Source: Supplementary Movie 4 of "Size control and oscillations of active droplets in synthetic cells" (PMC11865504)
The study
A cell-free system with no living cells. The authors make coacervate droplets from a short synthetic peptide and a polyanion (polystyrene sulfonate, PSS). A carbodiimide fuel converts the peptide into a short-lived activated form that makes droplets with PSS; it then hydrolyses back. They study how such chemically fuelled ("active") droplets behave over time.

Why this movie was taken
It is the bulk experiment with pre-nucleated droplets, not in a synthetic cell. 14 mM peptide, 15 mM PSS and 20 mM of the water-soluble fuel EDC in MES buffer (pH 5.3) were mixed in warm 0.5% agarose, so droplets formed and could fuse for a few minutes before the gel set, giving a wide range of starting sizes. The gel is meant to prevent later fusion. A layer of a second fuel, DIC, was then placed on top for continuous supply, and imaging began. Droplets are labelled with the dye sulforhodamine B; the false colour appears to show intensity (dark blue low, orange high; no key is given). Single panel, confocal Z-projection (layer about 6 µm thick), one frame per 30 s, clock 00:00 to 59:30 min. Scale bar 5 µm; arrows mark X and Y.

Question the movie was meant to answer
What happens over time to the sizes of droplets that start out different and are held in a gel under continuous fuel supply?

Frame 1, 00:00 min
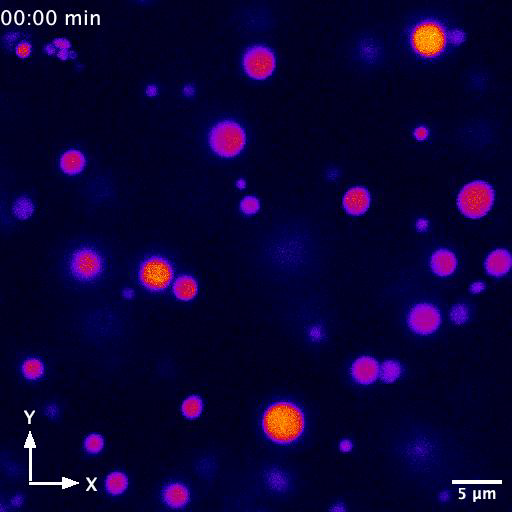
The droplets are coacervates held together by charge. EDC turns the peptide into an activated form, probably by converting acidic groups to an anhydride and so removing negative charge, which lets the now more cationic peptide bind the polyanion PSS and condense into a liquid phase. Water continually reverses the activation, so droplet material persists only while fuel replaces what hydrolyses. The DIC layer is meant to supply that replacement, while the agarose should leave molecules free to diffuse but hold droplets in place.

This separates growth by molecular exchange from growth by fusion. In passive emulsions, Ostwald ripening makes large droplets grow at the expense of small ones; in active droplets, theory allows turnover to slow or even reverse this, pushing sizes toward a common value.

At the start, the population is already phase separated and widely spread in size, from about 1 µm to just over 4 µm across, as expected from a few minutes of fusion before gelling. Most droplets are round, consistent with liquid relaxing under surface tension. Several pairs and one small cluster appear to touch yet remain distinct, perhaps held by the gel or merely overlapping in projection. Sulforhodamine B is concentrated in the droplets, but brightness also varies with depth, so the faint, blurred ones may simply lie out of focus.

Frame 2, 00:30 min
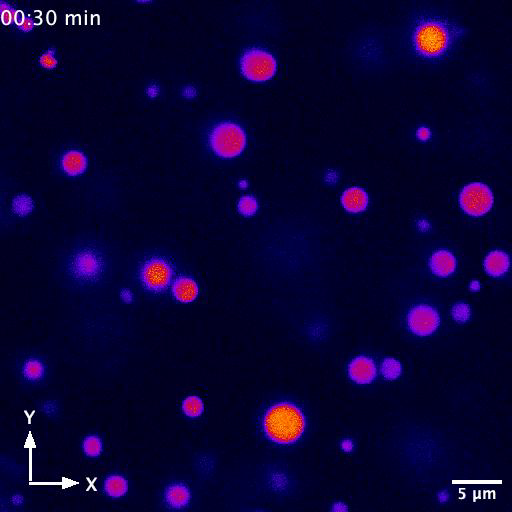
Over these 30 s the gel holds most droplets within a few tenths of a micrometre of their starting positions, but not rigidly. Neighbours shift in different directions, so they are probably jiggling in loose pockets of the agarose rather than drifting together with the stage. One pair that seemed to touch now shows a clear gap, so those two droplets were never joined.

The top left corner is much less confined: its cluster of small droplets is gone, one irregular, brighter droplet with a small bump lies nearby, and others have entered at the edge. The cluster may have partly fused or simply been carried away; 30 s sampling cannot tell. One large droplet nearer the centre has become slightly oval, perhaps from a merger or motion during the scan.

A few droplets dimmed and blurred, more consistent with leaving the focal layer than dissolving. Most of the largest well-focused droplets already look about 0.1 µm narrower, while those near 2 µm hold. That could be the first loss of material, but jiggling during the scan could blur their edges by a similar amount, so it is only a hint.

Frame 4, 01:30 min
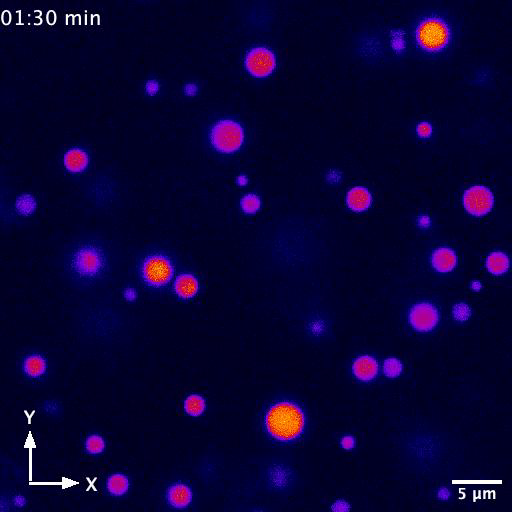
The largest droplets may already be losing material while most smaller ones hold steady. Several well-focused droplets about 2.5 to 4 µm wide now measure roughly 0.2 to 0.4 µm less across, whereas those near 2 µm change little. One sharp small droplet, below the bright one at upper right, goes the other way, from about 1.3 to 1.5 µm. Opposite changes in large and small droplets are what turnover could produce: hydrolysis acts throughout a droplet, so loss scales with volume, while resupply enters through the surface. One minute is too short to be sure, though, because large droplets span more optical slices and motion between slices would widen their projections more, and the small one also brightened slightly.

That caution is justified by the oval droplet near the top. It is round by 01:00 but narrower than even its former short axis, so its oval shape was probably mostly motion smear rather than a merger.

The gel is still locally loose: the bright, bumpy droplet at the top left has gone, and a small two-lobed object now sits beside the bright droplet at the top right. It could be an unfused pair or one moving droplet. No fusion is clearly visible.

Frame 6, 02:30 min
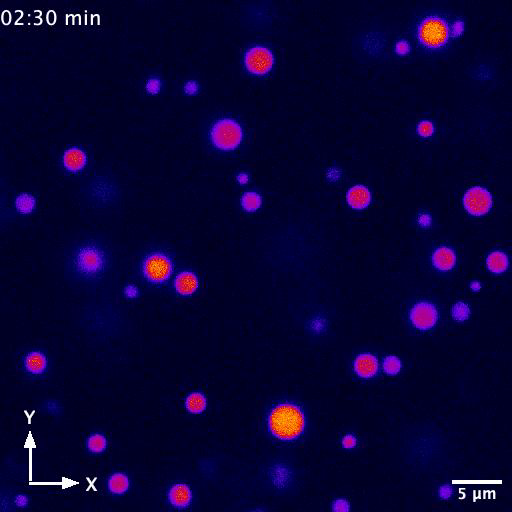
The largest droplets keep losing material, which strengthens the case for size-dependent shrinkage. The biggest narrows from about 3.9 to 3.7 µm, and others near 3 µm lose roughly 0.1 to 0.2 µm, while droplets of about 2 µm hold. The sharp small droplet below the bright one at upper right widens again, by nearly 0.1 µm to about 1.6 µm, so it is probably gaining material. All stay round, and the trend continues after the early motion has calmed, so smear is now a weaker explanation.

The shrinking droplets keep their sulforhodamine brightness, so they are probably losing volume rather than becoming dilute, bleaching or leaving focus. A simple fuel shortage should also shrink the small droplets; their persistence, and growth in at least one, fits faster net hydrolysis loss in large ones, perhaps with peptide passing through solution to small ones. This is opposite to Ostwald ripening.

The two-lobed object is now one round droplet, and another small droplet has appeared across its bright neighbour. Motion explains this as well as fusion does.

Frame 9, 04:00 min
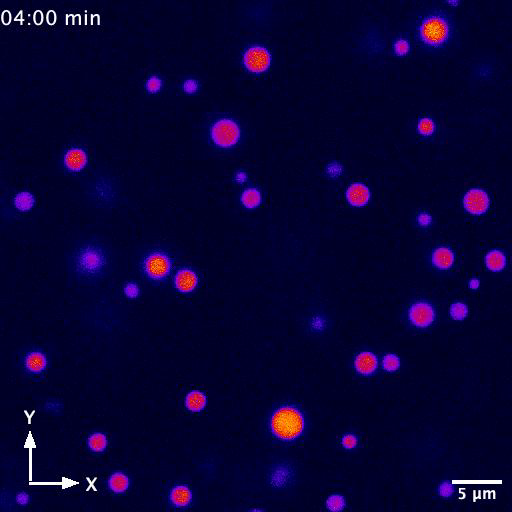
Net material loss now reaches the mid-sized droplets, while the small ones still hold. The largest narrows from about 3.7 to 3.4 µm, roughly a quarter of its volume if it is a sphere. Several near 3 µm lose about 0.3 µm, and some near 2.4 µm lose 0.1 to 0.2 µm. Droplets of 2 µm or less barely change, and the small one that was growing below the bright droplet at upper right gains only a little more, to about 1.7 µm.

Proportional shrinkage would take only about 0.1 µm off a 1.5 µm droplet, so no single unchanged droplet rules it out. The shared stability of the small ones, and the growth of one, favour size-dependent loss. Total droplet volume seems to be falling, perhaps because the initial EDC is being spent and DIC sustains less activated peptide. Falling fuel alone would not make a small droplet grow, so some activated peptide, newly made or released by large droplets, must reach it if its widening is real.

The small droplet beside the bright one at upper right moved around it and then away, so that contact did not end in fusion. Elsewhere droplets shift only slightly, and none visibly merge.

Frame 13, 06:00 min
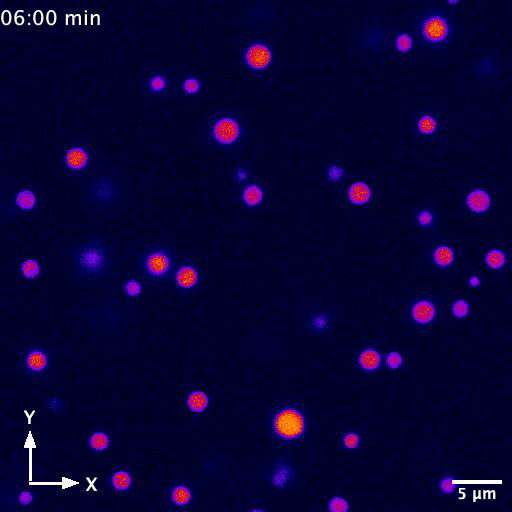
The population keeps converging by shrinkage from the top of the size range, and the loss now reaches smaller droplets. The largest droplet narrows from about 3.4 to 3.1 µm, again losing roughly a quarter of its volume. Others between about 2.1 and 2.9 µm lose 0.2 to 0.3 µm, and several just below 2 µm lose about 0.1 µm. The small droplet that had been growing levels off near 1.7 µm, and one near 1 µm holds. The boundary between shrinking and holding has thus moved down, perhaps because falling EDC lowers the size that resupply can sustain.

In passive ripening the smallest droplet should be among the first to dissolve. Its persistence fits activated peptide arriving through the surface fast enough to offset hydrolysis in a small volume, but not in a large one. No fusion occurs, so exchange, not merging, is narrowing the sizes.

Several shrinking droplets look slightly brighter, which argues against bleaching or dilution. Dye retention while volume is lost could explain this, as could a small focus change.

A droplet about 1.9 µm wide appears near the left edge between 05:30 and 06:00. Arriving at full size while its neighbours shrink or hold, it most likely moved in through loose gel rather than nucleated there.

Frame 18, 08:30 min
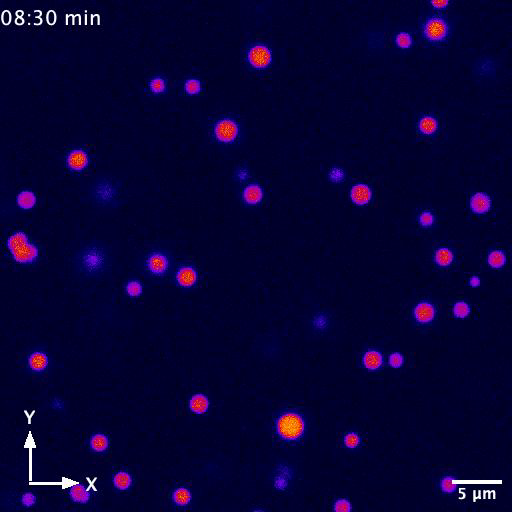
The droplets keep converging because the large ones lose material, though the loss now appears to be slowing. The largest narrows from about 3.1 to 2.8 µm in 2.5 minutes, after losing a similar width in the previous 2. Others near 2.1 to 2.6 µm lose about 0.2 µm, and those just below 2 µm lose about 0.1 µm, while those near 1.5 µm and the one near 1 µm hold within error. Slowing is expected if each droplet is approaching a size where surface supply balances hydrolysis in its volume, although a changing fuel level could also contribute. No well-tracked droplet dissolves.

Some droplets are still mobile. One passes beside the bright droplet at upper right, which still shrinks slightly, so this contact brought no visible fusion. The left-edge droplet leaves its place, and an object there looks elongated, then oval, then two-lobed. Fusing liquid droplets should round up instead, so this is more likely motion during the Z-scan or an unfused pair.

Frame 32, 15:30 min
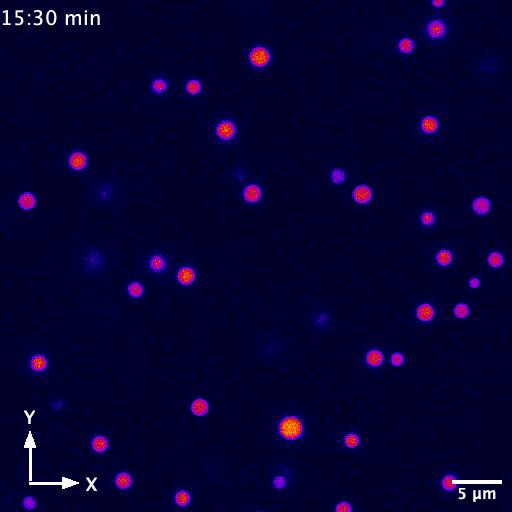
Shrinkage has slowed sharply, as expected if the droplets are approaching a balance between hydrolysis throughout their volume and resupply through their surface. The largest narrows only from about 2.8 to 2.6 µm in 7 minutes, after losing a similar or greater width in the previous 2.5. Spread over the same 7 minutes, others near 2.2 to 2.4 µm lose about 0.2 to 0.35 µm, those just below 2 µm about 0.2 µm and those near 1.6 µm about 0.1 µm; droplets below about 1.5 µm, including the one near 1 µm, hold within error. The loss is still greatest in the larger droplets, yet it now touches sizes that held earlier. The upper-right droplet shrinks more, but it also dims, so a focus change may contribute.

The smallest droplets' survival shows no sign of Ostwald ripening. It suggests that DIC is now sustaining enough activated peptide to offset hydrolysis, although the downward creep of the mid-sized droplets suggests that the fuel level may still be settling.

The two-lobed object at the left edge was most likely motion: one minute later a single small droplet lies nearby, and it too is gone by 11:00. Most remaining droplets barely move, and none visibly fuse or dissolve, so the narrowing spread still points to molecular exchange.

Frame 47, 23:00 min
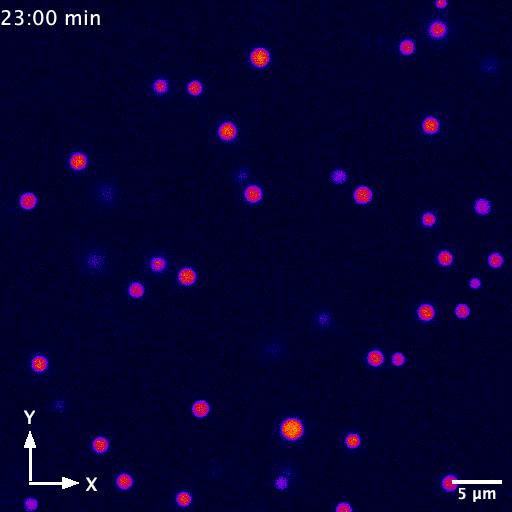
The droplets have almost stopped changing size, as expected if resupply now nearly balances hydrolysis in each one. Over 7.5 minutes the largest loses at most 0.1 to 0.2 µm from about 2.6 µm, the next largest change by about the measurement error, and those near 1.5 µm and the one near 1 µm hold. None visibly dissolves, nucleates or fuses, and even the close pair at lower right keeps its gap. If fuel had run out, continued hydrolysis should have shrunk them all, so DIC is probably sustaining activation.

The sizes are not yet uniform, however: they still span more than twofold, and the small droplets show no growth over this interval. The narrowing so far therefore comes mostly from loss by large droplets, with only a small early gain by small ones, and this stasis alone cannot distinguish balanced turnover from very slow exchange.

The droplets now shift slightly together, so the gel holds their relative positions. Some briefly dim near 18:00 and then recover, consistent with focus drift rather than material loss.

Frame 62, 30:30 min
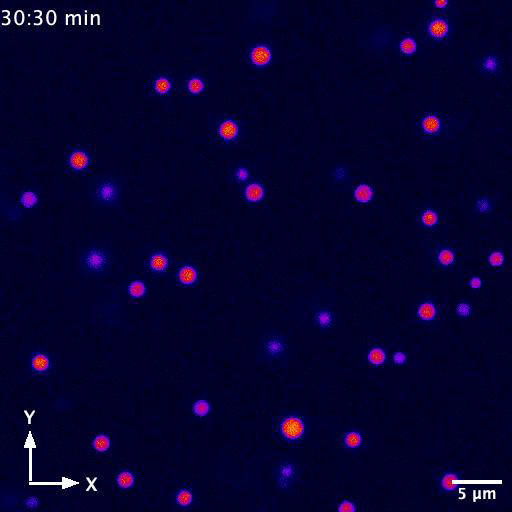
The droplets have settled into a near-steady size, so activation and hydrolysis are probably close to balanced in each one. Over 7.5 minutes the largest stays near 2.4 to 2.5 µm, well-focused mid-sized droplets hold within error, and the smallest, near 1 µm, persists. Because the large droplets lost volume within minutes earlier, a continuing supply from DIC explains this better than exchange having simply stopped, but constant size does not show turnover directly.

No droplet visibly dissolves, nucleates or fuses. Several faint droplets brighten while others dim, then partly reverse together, as expected when a slight focus shift samples different depths, not when material passes between droplets. Near the bottom, two close droplets exchange prominence in the same way, so they probably sit at different depths and remain separate.

The spread stays roughly twofold: small droplets are neither consumed, as in ripening, nor clearly catching up.

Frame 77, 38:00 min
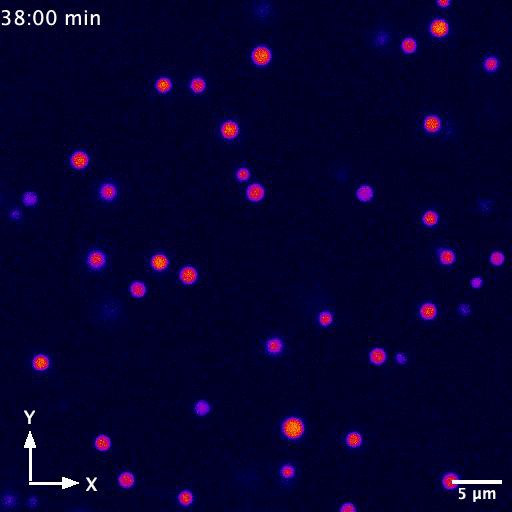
The droplets are holding the near-steady sizes they reached earlier, so activated peptide is probably still arriving about as fast as it hydrolyses. The largest stays near 2.4 µm and the well-focused mid-sized droplets hold within error. At the early loss rate, roughly a quarter of the volume every two minutes, the largest would have narrowed by about 0.7 µm, which would be easy to see.

The main brightness changes do not show material passing between droplets. Some small and mid-sized droplets gradually sharpen while others fade, regardless of size, as a slow focus shift would produce. Faint objects that become clearer, some already detectable before, are therefore more likely droplets entering the imaged layer than new nucleation. Those coming into focus are about 1.4 to 2 µm wide, within the existing range, suggesting that nearby depths hold a similar population.

No droplet visibly fuses, and the smallest sharp one, near 1 µm, persists, so ripening remains undetectable. The roughly twofold spread also persists.

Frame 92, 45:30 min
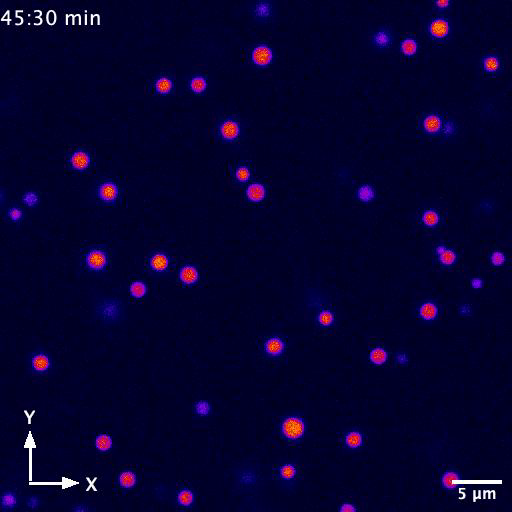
The droplets still hold near-steady sizes, consistent with activation continuing to offset hydrolysis. The largest stays near 2.3 to 2.4 µm, the well-focused mid-sized droplets hold within error, and the smallest tracked one, near 1 µm, fades slightly but persists.

A roughly 1 µm droplet becomes distinct against a larger one at right. It was already a faint shoulder at 38:00 and its host keeps its size and shape, so it is probably a separate droplet coming into focus rather than a bud, fission or new nucleation. Another small droplet emerges similarly beside a larger one at upper right, while others elsewhere fade. Liquid droplets in true contact would be expected to fuse and round up, so depth or a film of gel probably separates these pairs.

Close neighbours are where passive ripening should be easiest to see, yet neither small partner visibly shrinks. Focus drift limits that test, and the small droplets still show no clear growth toward the larger size.

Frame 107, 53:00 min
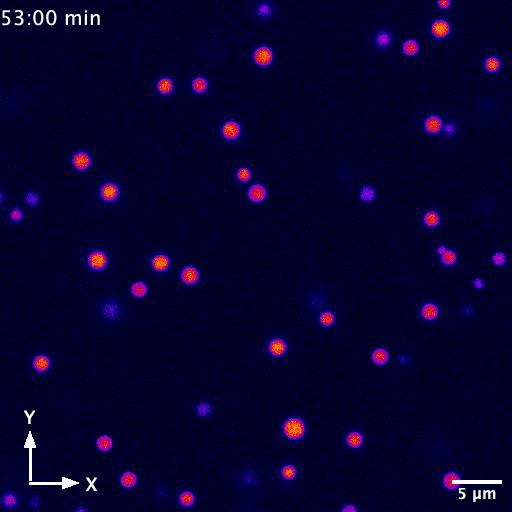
The droplets remain in a near-steady state, with no net gain or loss of material detectable over these 7.5 minutes. The largest stays near 2.3 µm, the bright mid-sized droplets hold within error, and the small tracked droplet near 1 µm persists. The two close pairs at the right also survive with neither partner shrinking, so the small droplets are still not feeding their larger neighbours as passive ripening would predict. DIC is probably still offsetting hydrolysis, although stasis alone cannot show that turnover continues.

The whole population shifts together by only about 0.1 µm, so the gel now holds the droplets firmly, and none fuse or nucleate. Some dim droplets slowly brighten while others slowly fade, regardless of size, so the imaged layer is probably still creeping through a fixed population.

Some of the roughly twofold spread may be overstated: several of the smallest droplets are also dim, and may be only partly captured by the imaged layer. Yet the bright droplets alone still range from about 1.4 to 2.3 µm, so convergence remains incomplete.

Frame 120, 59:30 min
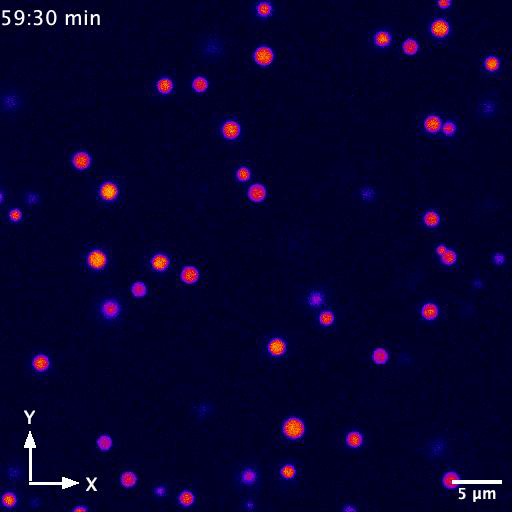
The droplets end the hour near a steady size, with the largest still about 2.3 µm and the bright mid-sized ones unchanged within error. Activated peptide is therefore probably still being made about as fast as it hydrolyses, though constant size cannot prove turnover.

Several droplets brighten steadily while others of similar size fade, without moving, so a slow focus drift explains this better than material exchange. One droplet near 1 µm at right almost disappears; larger ones fade too, so dissolution is unlikely but not excluded.

The newly sharp droplets refine the size range. The small upper-right partner is really about 1.4 µm, whereas the lower-right partner is now bright yet only about 1.1 µm. The twofold spread is therefore real, and both pairs remain unfused.

Overall, the largest droplet lost roughly 85% of its early volume, mostly within 15 minutes, while small ones largely persisted and at least one grew slightly at first. Sizes converged without visible fusion or Ostwald ripening, as volume-wide hydrolysis with surface-limited resupply would produce, but not to one common value.

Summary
Activated peptide and PSS condense into droplets that last only while fuel replaces what hydrolyses. In a closely related peptide–PSS system, DIC makes a cationic anhydride with a half-life of about a minute, formed mainly outside droplets and hydrolysed mainly inside (PMC10582082). Sizes began widely spread, about 1 to 4.2 µm (00:00). Large droplets lost material first: the largest reached 3.7 µm by 02:30 and 2.6 µm by 15:30. It then slowed sharply, reaching 2.4 µm at 38:00 and 2.3 µm at 59:30, after losing roughly 85% of its volume.

Droplets near 2 µm held for the first few minutes, then narrowed by about 0.1 to 0.5 µm. One sharp small droplet at upper right grew, from about 1.4 to 1.7 µm, mostly between 00:30 and 04:00. Several dimmer ones also widened, but brightened as they would on entering focus. The size separating shrinking from holding droplets fell from about 2 µm at 02:30 to about 1.5 µm by 15:30, perhaps because the EDC was being spent.

Hydrolysis throughout the volume with resupply through the surface would produce this pattern. Early motion in the loose gel subsided, no fusion was clearly visible, and most late appearances and disappearances fit focus drift.

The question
Droplets that start different converge toward roughly 1.7 µm and then hold. Shrinkage of large droplets is clear between 00:00 and 15:30, and the plateau is clear between 38:00 and 59:30. Growth of small droplets is well supported in only one here, but in the paper's companion movie droplets nucleated inside the gel grow from below 1 µm to a similar size and hold. No Ostwald ripening appears: small droplets are not consumed by larger ones. Models of active droplets predict such convergence from a broad start (PMC9839783).

Convergence is incomplete, since sharp droplets still span about 1.1 to 2.3 µm at 59:30. The movie does not show the mechanism. Falling EDC could explain some early shrinkage, though not growth of a small droplet; in the gel-free companion movie with DIC alone, a large droplet also loses about a sixth of its width in 10 minutes. Constant size does not itself prove turnover, but if this activated peptide is as short-lived as the related one, a 20-minute plateau needs continued supply.

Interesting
1. Most well-focused droplets brighten, including shrinking ones: one near the centre went from about 3.6 to 1.9 µm while its signal rose by about a quarter (00:00 to 15:30). Total droplet volume fell by about three quarters, so retained dye may be shared by less droplet phase, or the phase may become denser. Confidence is low, because focus and projection affect brightness. Calibrated single-plane imaging with labelled peptide and PSS, plus FRAP, would test this.

2. The largest droplet stays largest, although others initially 3.2 to 3.8 µm end near 1.6 to 1.9 µm. Slow relaxation or local competition for peptide could leave this difference. The observation is firm, the cause unknown. Longer movies with full 3D volumes could relate final size to neighbour distance, and removing fuel would show whether the plateau needs supply.

3. Very close pairs persist, notably two at right at 59:30. A gel film, charge or depth separation could prevent fusion. I am fairly sure they remain distinct, but not that they touch. High-resolution Z-stacks, labelled agarose and different gel strengths would distinguish these.

